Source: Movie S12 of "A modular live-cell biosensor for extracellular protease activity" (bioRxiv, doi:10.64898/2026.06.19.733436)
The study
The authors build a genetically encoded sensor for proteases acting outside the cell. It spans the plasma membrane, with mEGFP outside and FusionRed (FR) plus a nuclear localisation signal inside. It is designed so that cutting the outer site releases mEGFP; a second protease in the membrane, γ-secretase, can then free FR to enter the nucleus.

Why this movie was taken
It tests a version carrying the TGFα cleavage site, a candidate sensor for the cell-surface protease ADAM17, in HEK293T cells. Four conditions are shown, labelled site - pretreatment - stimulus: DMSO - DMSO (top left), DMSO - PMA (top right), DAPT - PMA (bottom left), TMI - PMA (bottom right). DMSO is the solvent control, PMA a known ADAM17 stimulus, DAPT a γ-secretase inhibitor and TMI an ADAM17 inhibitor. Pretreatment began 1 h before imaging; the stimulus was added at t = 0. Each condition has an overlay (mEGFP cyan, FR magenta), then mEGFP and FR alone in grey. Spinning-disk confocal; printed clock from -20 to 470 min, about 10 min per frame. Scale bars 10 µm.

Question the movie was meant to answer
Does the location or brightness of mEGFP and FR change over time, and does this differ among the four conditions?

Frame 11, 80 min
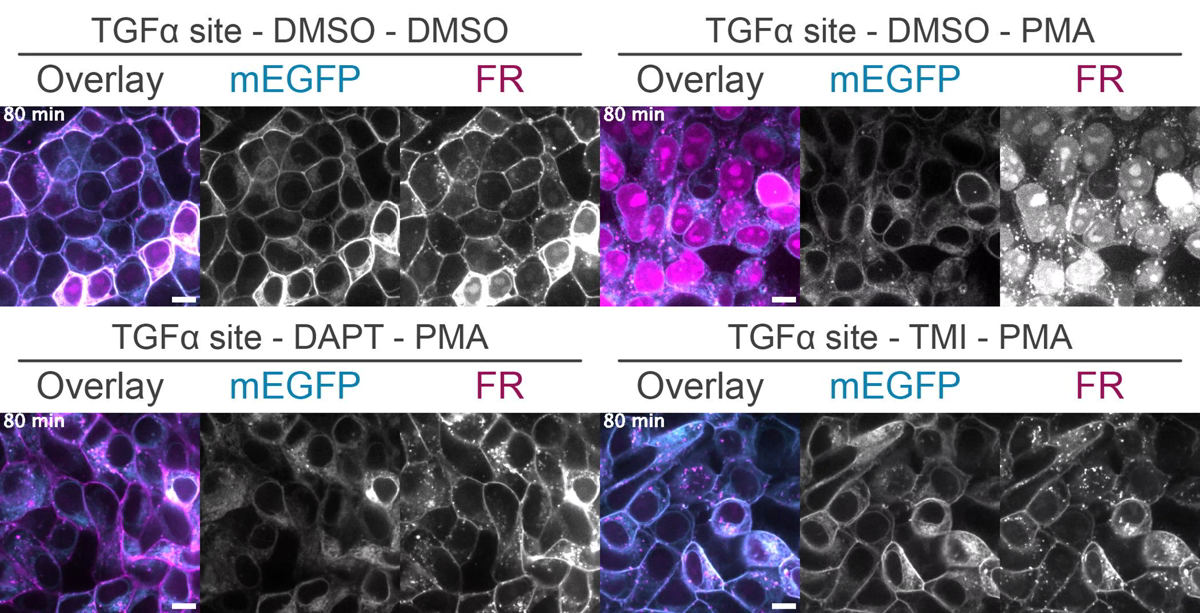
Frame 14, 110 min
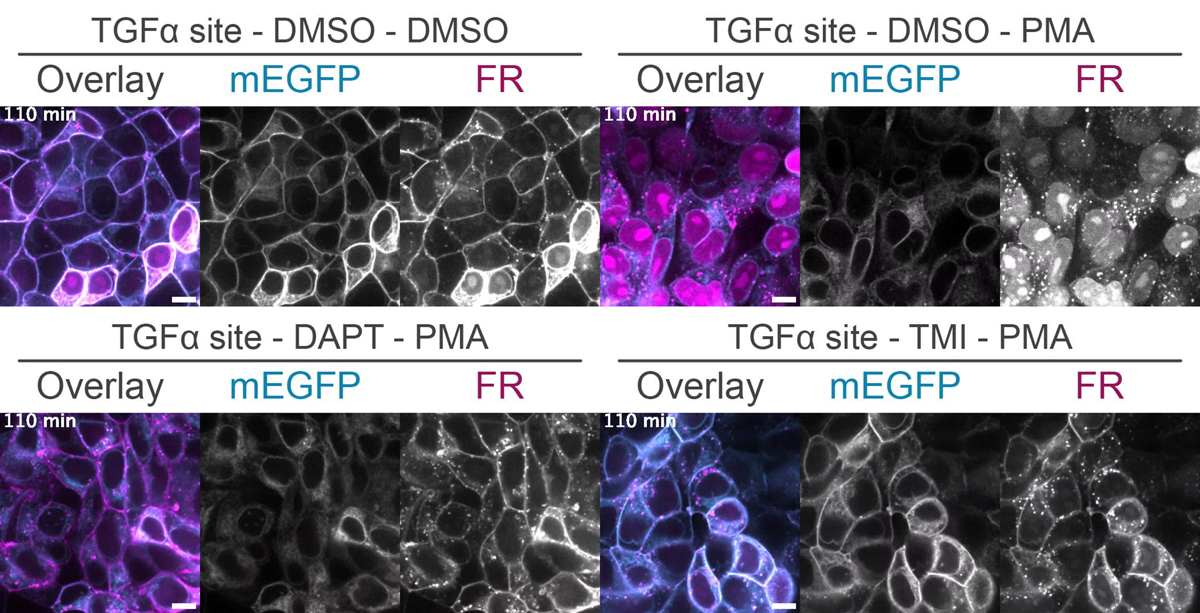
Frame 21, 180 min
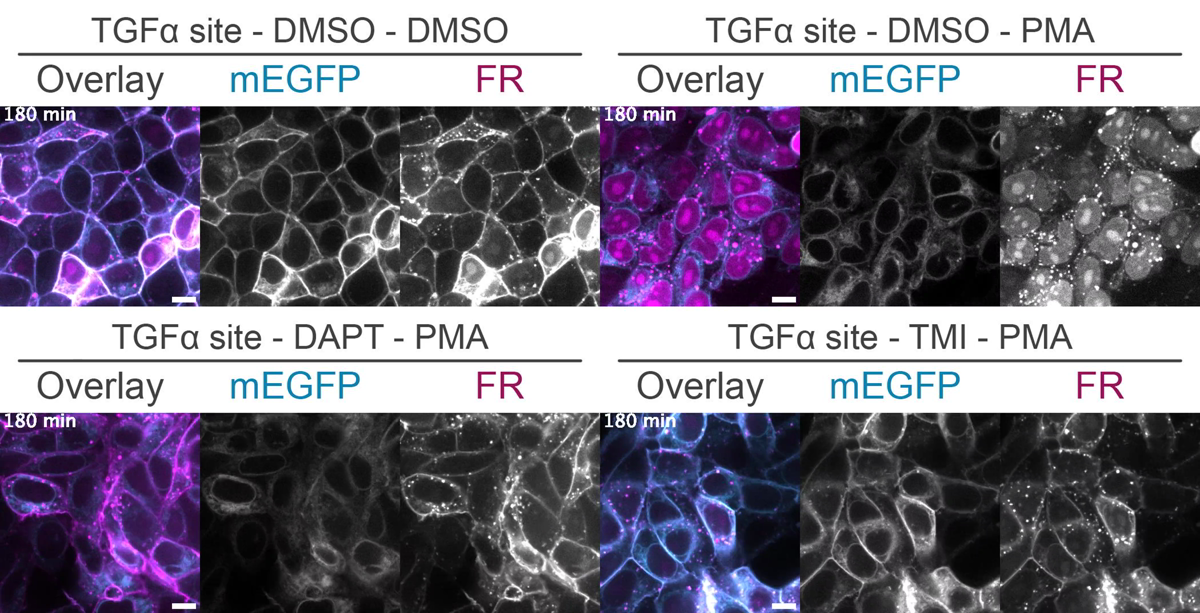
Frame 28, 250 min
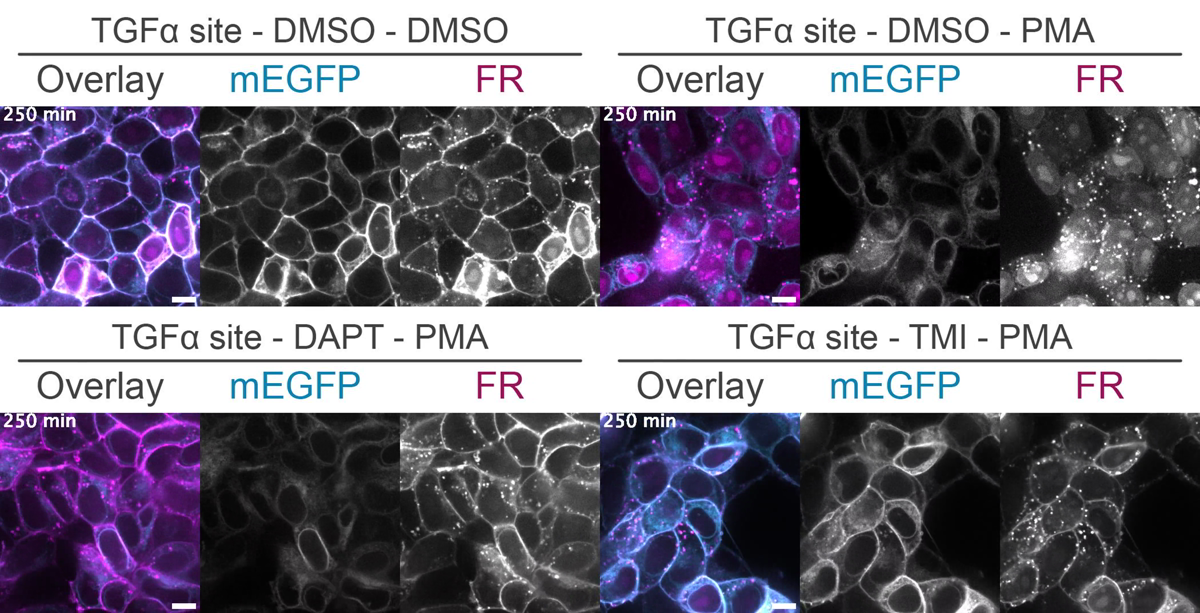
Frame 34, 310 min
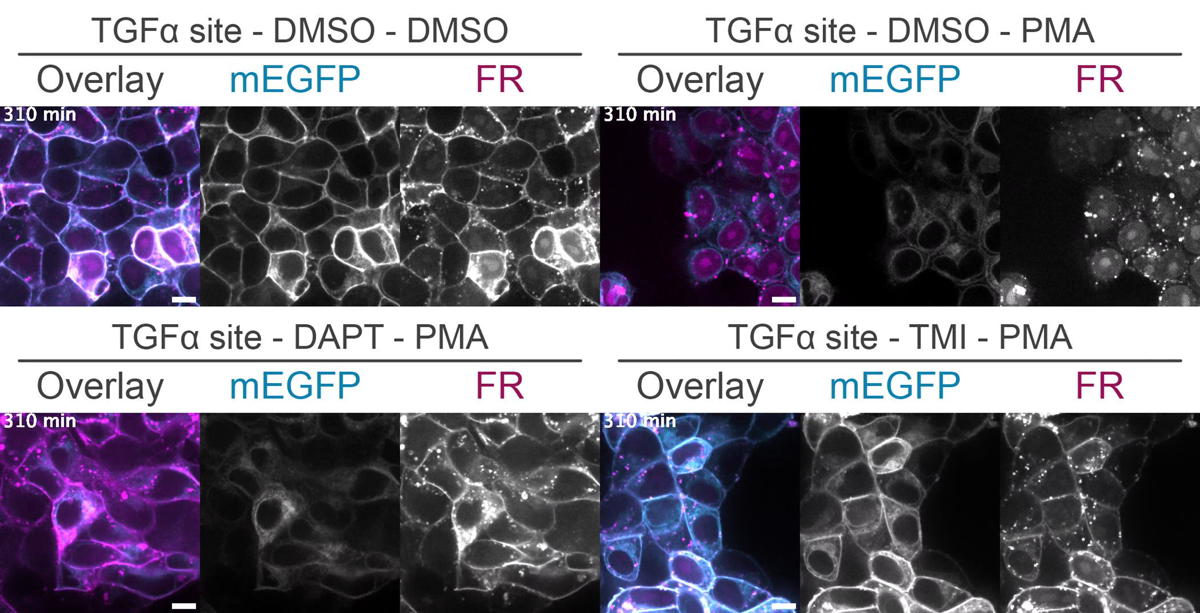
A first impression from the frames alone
Freed FR is a transient nuclear signal that decays even though border mEGFP stays low. Seen: nuclear FR peaks at about 60-70 min, is back near its starting level by about 250 min and ends near half of it. Border mEGFP stays almost absent for most of this time, and unstimulated nuclei show no such fall over 80-250 min. Known: γ-secretase cuts leave a new N-terminus, and for Notch-type fragments that residue can set stability through N-degron pathways. Inference: the released FR-NLS fragment may be short-lived, so the sensor would report recent cleavage rather than total cleavage. Ending below the start suggests that supply of new cut stub also falls below its basal rate. Migration and focus changes add uncertainty, because different cells are sampled late.

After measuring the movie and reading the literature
Freed nuclear sensor signal fades within hours
After the sensor is cut, its red fragment fills the nucleus for about an hour and then fades over several hours although little new sensor returns to the cell border; the authors already plotted this decay for another protease.

What cannot be shown comes first: these movies contain no proteasome block, synthesis block or z-stack, so why the nuclear signal fades is inferred. What is seen is that it fades. In PMA-stimulated cells of Movie S12, nuclei found from mEGFP alone rose from a median FR of 66 to 145 at 60-80 min, then fell to 86 at 240-260 min, 65 at 300-320 min and 36 at 450-470 min, while ring mEGFP fell from 153 to about 50. Unstimulated nuclei were flat from 60 to 260 min. Return to the starting level comes nearer 300 than 250 min.

The pattern recurs in 4 of 4 comparable panels from three other movies. The cleanest are TEV protease washout (28 of 33 tracked nuclei falling; PBS 14 of 29) and MCF10A cells, which stay in place (50 of 64 falling under PMA; unstimulated 43 of 76; uncleavable sensor under PMA 39 of 66, near-zero slope). In S12 itself the same-nucleus evidence is modest: 27 of 38 fell, against 23 of 35 unstimulated, p=0.034, and a simpler tracker did not separate them by sign.

Some measurements go against a pure turnover reading. In S10, uncleavable-sensor HEK293T nuclei under PMA also dim (26 to 17), with tracks falling about as fast as the cleavable panels. PMA-driven shape, focus and movement changes therefore contribute. Together with late dimming in unstimulated cells and high starting haze, they undo the claim that ending below the start means supply drops below its basal rate.

The most likely main cause is still turnover of the freed fragment over about two hours once the surface pool is spent. The N-degron route is plausible, since for APP-family fragments the residue exposed by γ-secretase governs proteasomal degradation (PMC3715505), but nothing here tests it.

The paper already reports the phenomenon. Fig. S5b plots nuclear FR peaking near twofold, decaying with a half-life of 149 min and ending near half its start, while mEGFP recovers more slowly; the text attributes return to degradation and re-synthesis. For the PMA experiment only the N/M ratio appears, falling from about 1.35 to 1.1 (Fig. 5j), so that panel understates how far the nuclear signal drops. What remains new is that caution, not a discovery.

One loose end rests on one field per condition: ring mEGFP stays low for hours under PMA unless ADAM17 is blocked, although PMA is reported to eliminate mature ADAM17 (PMC5059621). S10 is less clear on this.

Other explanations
1) Photobleaching. For: DMSO-DMSO falls 48 -> 32 late; authors mention bleaching. Against: no fall there over 80-250 min; S7 PBS and S14 MEKi-PMA hold. Contributor; main cause 0.07.
2) Focus, shape change, migration and sampling under PMA. For: colony edge enters, background 37 -> 7; S10 No-site PMA nuclei dim (26->17) and their tracks fall at -0.146 ln/h, 17 of 28. Against: S14 No-site PMA is flat in tracks (-0.009, 39 of 66) while TGFa-PMA falls; TEVp cells decay without PMA. Sizeable contributor in HEK293T and probably most of 'ends below start'; main cause 0.12.
3) Loss of ADAM17 after PMA. PMC5059621 reports mature ADAM17 lost within hours. It could cut supply but cannot remove FR already in the nucleus, and ring mEGFP does not return in DMSO-PMA or DAPT-PMA. Contributory 0.2.
4) Export or sequestration in FR puncta: puncta are visible, flux not measured; 0.05.
5) Dilution by division or growth: not measured; thought minor (inference).

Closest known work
Nearest: source preprint 10.64898/2026.06.19.733436 (opened): same sensor platform, same peak and decay, including ending near 0.5 of start; differs in TEVp plus washout rather than continuous PMA. Left as new: only the raw nuclear FR time course under PMA, which follows from the above.
PMC3715505 (opened): APP-family intracellular domains are degraded by the proteasome, and the N-terminal residue left by gamma-secretase sets nuclear signalling. Same principle as the proposed N-degron; differs in substrate and method (Westerns and imaging after inhibitors).
PMC5059621 (opened): PMA causes shedding, then loss of mature ADAM17 within hours in HEK293. Bears on supply; no sensor.
PMC6756091 (abstract only): review; released RTK intracellular domains go to nucleus or proteasome.

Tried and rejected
A first segmentation script failed on array sizes; rerun with fixed panels. Whole-panel FR rejected because cells leave the PMA field. Nearest-neighbour tracking was too fragmented (S12 PMA 20 tracks, median span 50 min) and did not separate PMA from control by sign; flow-assisted tracking replaced it, both are reported. That run ended before the S14 DAPT and TMI panels and the S14 rank test, so these are not reported. 'Ends below start, so supply falls below basal' rejected: No-site PMA ends lower too, DMSO-DMSO falls late, and starting haze is high. Searches for an NRG fragment N-degron or synNotch fragment lifetime gave no direct match.

